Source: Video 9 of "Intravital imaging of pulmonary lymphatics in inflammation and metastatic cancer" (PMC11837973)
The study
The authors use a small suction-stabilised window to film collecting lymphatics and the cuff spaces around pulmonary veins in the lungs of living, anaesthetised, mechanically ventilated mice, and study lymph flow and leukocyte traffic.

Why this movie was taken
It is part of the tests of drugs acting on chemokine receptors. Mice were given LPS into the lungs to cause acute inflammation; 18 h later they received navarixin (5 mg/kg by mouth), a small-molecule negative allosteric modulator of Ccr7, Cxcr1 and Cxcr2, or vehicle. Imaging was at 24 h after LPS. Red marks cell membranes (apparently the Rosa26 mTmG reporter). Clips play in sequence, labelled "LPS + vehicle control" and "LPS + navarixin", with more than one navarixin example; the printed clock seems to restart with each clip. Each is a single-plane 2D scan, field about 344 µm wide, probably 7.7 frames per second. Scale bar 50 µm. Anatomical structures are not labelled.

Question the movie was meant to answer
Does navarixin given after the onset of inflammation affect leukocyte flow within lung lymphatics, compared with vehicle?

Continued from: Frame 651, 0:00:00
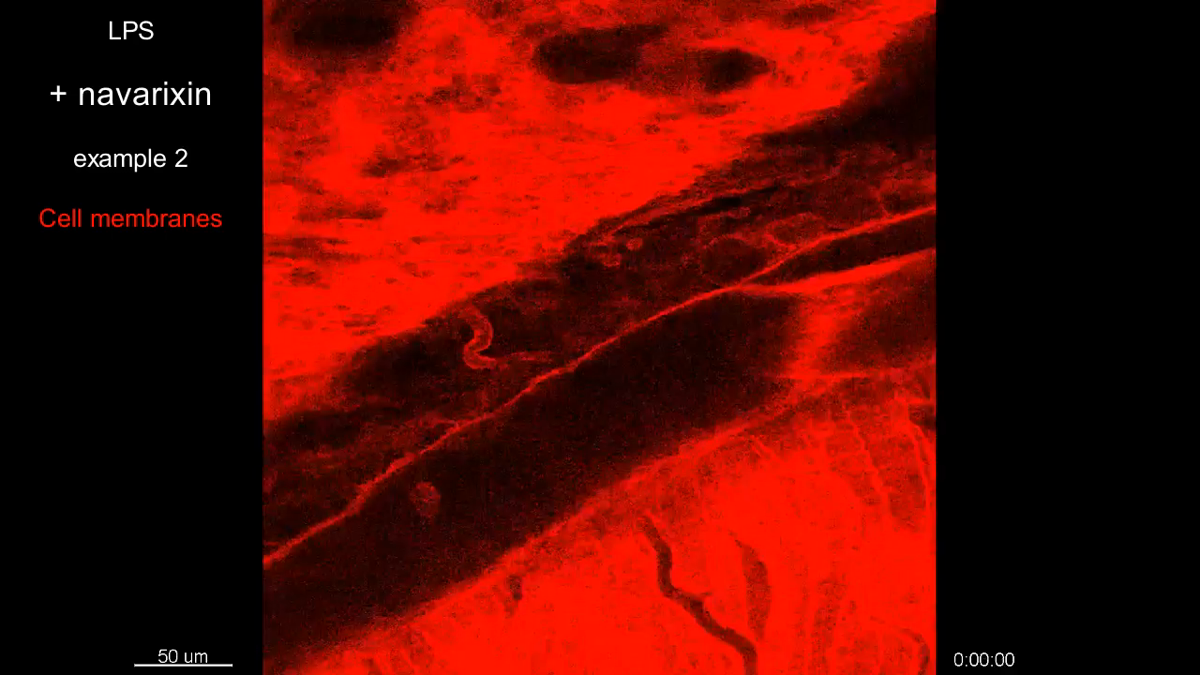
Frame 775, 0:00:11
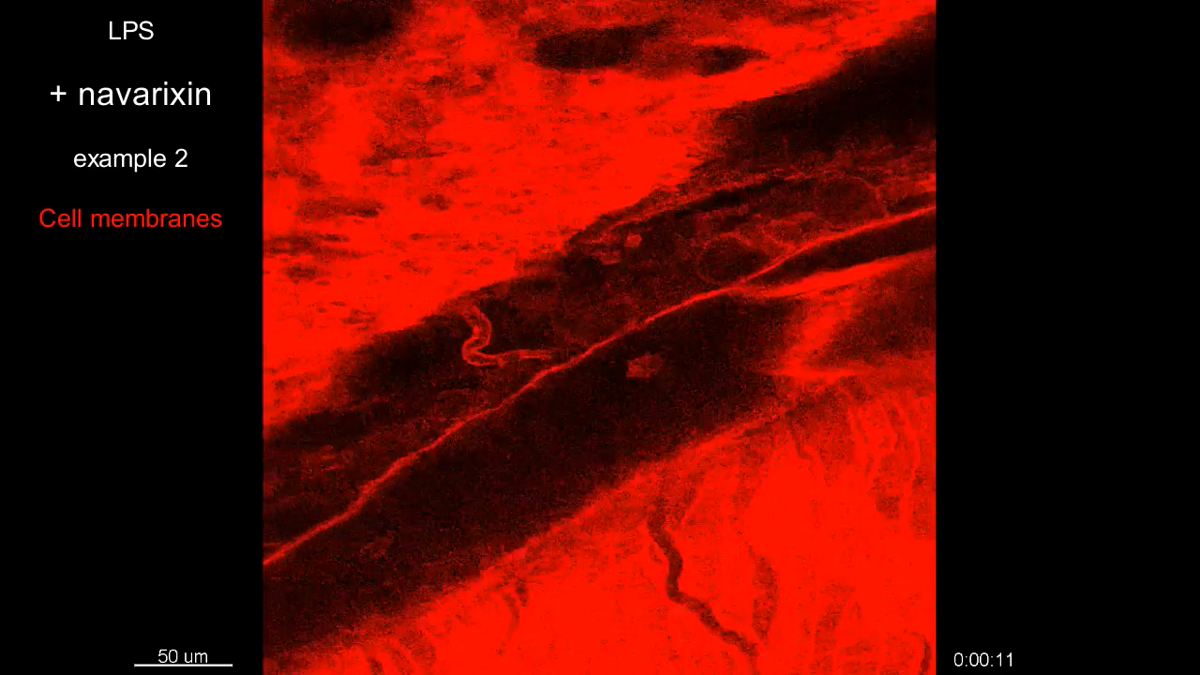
Lymph in this second navarixin-treated collector is flowing, carrying its leukocyte about 130 µm toward the valve in 11 s. At roughly 12 µm/s net, this is far faster than crawling and several times faster than the drift in the first treated vessel, though slower than the cell beyond the vehicle valve. Weak flow is therefore not a consistent feature of navarixin treatment. A faint second body, probably another leukocyte, hovers well upstream from about 6–8 s, so delivery is sparse but not abolished.

The cell advances by rocking: it surges, then slips back, often by 10–20 µm, nearly every breath. At about 1.6 and 2.6 s it surges fast enough to smear across the scan. The hazy band, probably an obliquely cut leaflet, bows upstream at about the breathing rate, and the cell tends to slip back at those moments. Fluid that reverses and pushes the leaflet upstream would explain both, so the valve is probably turning oscillating flow into net forward transport. The cuff capillary's profile also changes with breathing, so a focal shift contributes. The cell has not yet reached the valve. Small cells in the adjacent cuff keep their places, showing that transport is confined to the lymph.

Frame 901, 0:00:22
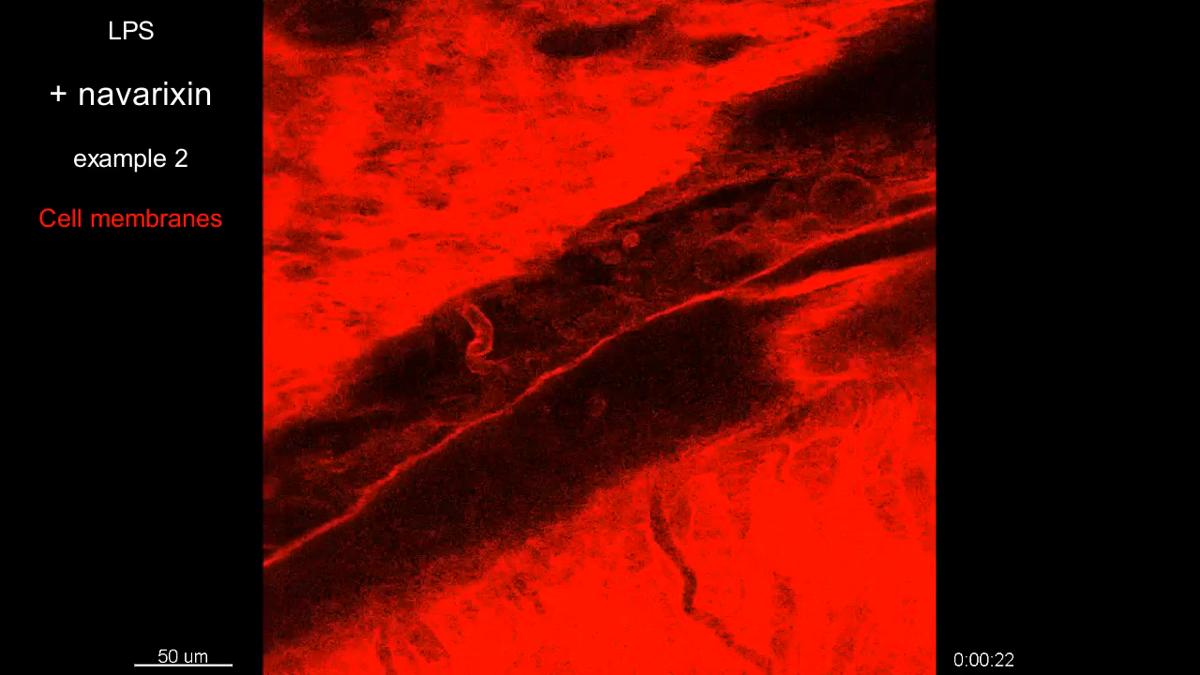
Lymph is still moving leukocytes through this navarixin-treated collector, at most about three in view at once. The large leukocyte rocks forward to the valve by about 15 s. At 16 s it lies pressed against the band, near the cuff-side wall, as the band bulges downstream. It is then no longer distinct, though a rounded haze persists at that spot until about 19 s. It has probably entered the valve, but its exit is not seen.

A smaller body beside it, seen from about 13 s, reaches the band by 16–17 s at roughly 7 µm/s, then hovers just upstream for about 4 s and is lost by 21 s. The valve tissue therefore delays cells rather than passing each at once. The cell at mid-vessel at 22 s is the faint one already upstream at 9–11 s, which has advanced about 100 µm at roughly 10 µm/s. Delivery is sparse but persistent, weakening the idea that navarixin abolishes traffic.

The band bows upstream and relaxes about once per breath, as alternating pressure across a valve might cause. The cuff capillary disappears or shortens at some of those moments, so breathing also shifts the focal plane. Small cuff cells largely keep their places, confirming that rapid transport belongs to the lymph.

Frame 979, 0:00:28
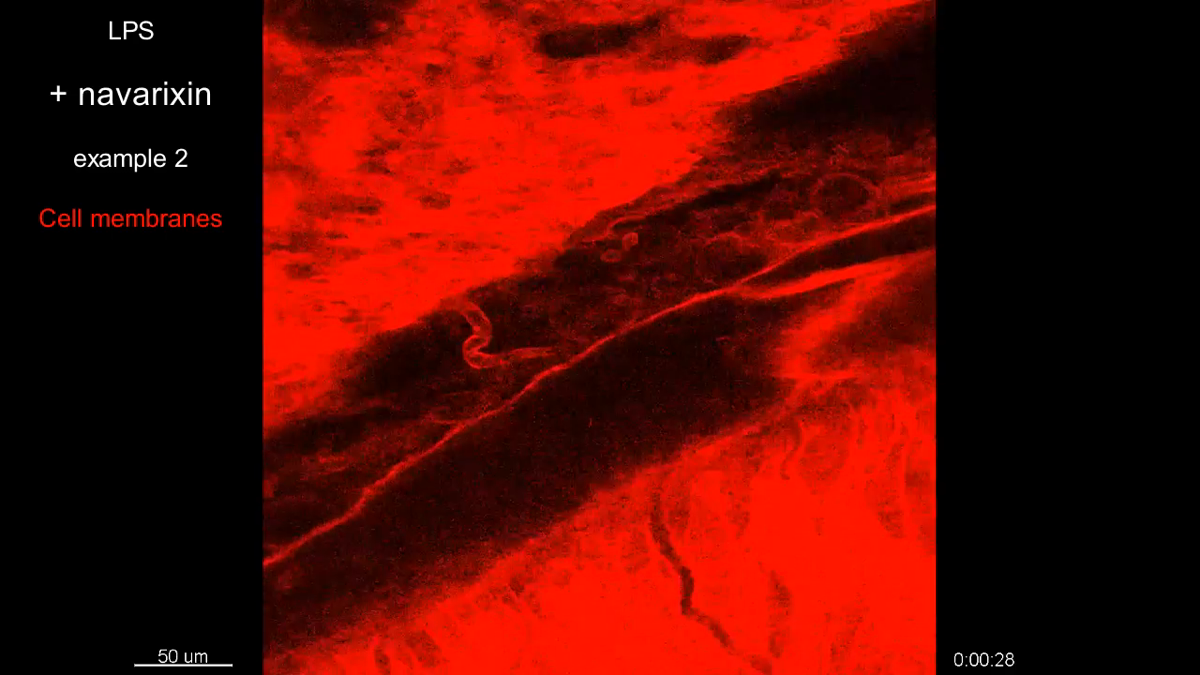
Lymph keeps carrying single leukocytes toward the valve in this navarixin-treated collector, in unsteady pulses. The cell seen at 22 s rocks back and forth by about 15–25 µm with each breath but advances some 80 µm by 28 s, roughly 12–13 µm/s net, and ends against the upstream face of the valve band; passage through the valve is not shown. Its slips backward explain why it can seem to stand still for a second. Another cell appears briefly at the far upstream end at about 26 s and one is there again at 28 s, so supply continues one cell at a time, with no burst like that in the vehicle clip.

The band, probably valve leaflet, cycles with breathing between bowing upstream around a rounded sinus and lying slanted across the lumen, with its cuff-side end farther downstream. The cell tends to be forward when the band is slanted and back when it bows, linking leaflet position to the direction of flow. Pressure swings from breathing are the plausible cause, though the cuff capillary's changing profile shows that focal shift is part of the picture. The small cuff cells stay put, including one beside the bright round cell that comes in and out of view.

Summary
Collecting lymphatics drain the inflamed lung, using pulsing lymph to carry leukocytes and leaflet valves to limit backflow. Lung tissue moved about 1.8 times per second in all three clips, a ventilator rhythm. In the vehicle clip (0:00–0:14) the valve closed and reopened about every half second. Up to about seven free cells crowded the lumen at 6–7 s; cells crossed the valve at about 5.7 and 8 s; and one moved downstream at nearly 30 µm/s in forward jumps and smaller backward slips (11–14 s). Two cells stayed on the vein-side wall.

In navarixin example 1 (2:58–3:27), ragged cell-sized material slid out from the leaflet tips at 3:00, then sloshed through the distended sinus at a few micrometres per second and was gone by about 3:20. The upstream lumen was otherwise empty. The leaflets stayed in contact in this plane, but the length of contact changed within each second.

In navarixin example 2 (restarted clock, 0:00–0:28), three successive leukocytes rocked toward a probable valve, the two best followed at about 12 µm/s net. One was pressed against the valve at 16 s, one hovered there until about 21 s, and one arrived at 28 s. None was clearly seen beyond it. All three collectors stayed filled.

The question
The movie answers partly. Leukocyte flow looks lower with navarixin: the vehicle vessel showed bursts of up to about seven free cells and clear valve crossings in 14 s, whereas example 1 was nearly empty and example 2 held at most about three cells during 28–29 s each. By their clocks the navarixin clips play about twice as fast as the vehicle clip, so they look busier than they are. Transport was not abolished. Example 2 is the more informative, because moving cells show that stalled lymph does not explain its sparse traffic, which fits reduced entry. In example 1, slow flow could itself explain the scarcity.

The movie cannot establish a drug effect or its receptor. It shows one vehicle vessel and two treated ones, briefly, in single planes, with bursty arrivals, unidentified cells and no pre-dose view. The vehicle lumen itself fell from about seven free cells to almost none within 5 s, and an isotype-control vessel elsewhere in this study carried mostly single cells while an anti-Ccr7 vessel carried clusters. Navarixin is mainly a CXCR1/2 blocker and competed only weakly at human CCR7 in a cell assay (PMC6709783), so Ccr7 should not be assumed to be the target.

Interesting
1. Two leukocytes held to the vehicle collector's wall despite flow (0:00–0:14), and the authors label these same cells adherent in another movie; neither treated vessel showed clear wall-held cells. Chemokine-supported adhesion might retain cells inside collectors. Retention is fairly certain; the drug link is weak. Imaging labelled dendritic cells, T cells and neutrophils before and after dosing, with integrin or Ccr7 blockade, would test it.

2. Valves seem to rectify a sloshing flow. Cells tended to go forward when vehicle leaflets parted (11–14 s) and slip back when example 2's leaflet bowed upstream (0:00–0:15), while example 1's cells mostly sloshed beside leaflets that never clearly parted (2:58–3:27). Stronger back-pressure in example 1 could explain its small net flow. The rocking is certain; its pressure cause is inferred, and focal shift could contribute. Fast volumetric imaging with a lymph tracer during altered airway pressure would test it.

3. Small cells in example 2's broad perivenous cuff stayed put while lymph cells moved past (0:00–0:28). They could be leukocytes failing to enter lymph, or resident cells. Their stillness is fairly certain, their identity is not. Cell-type reporters and cuff counts over hours, with and without navarixin, would distinguish these.

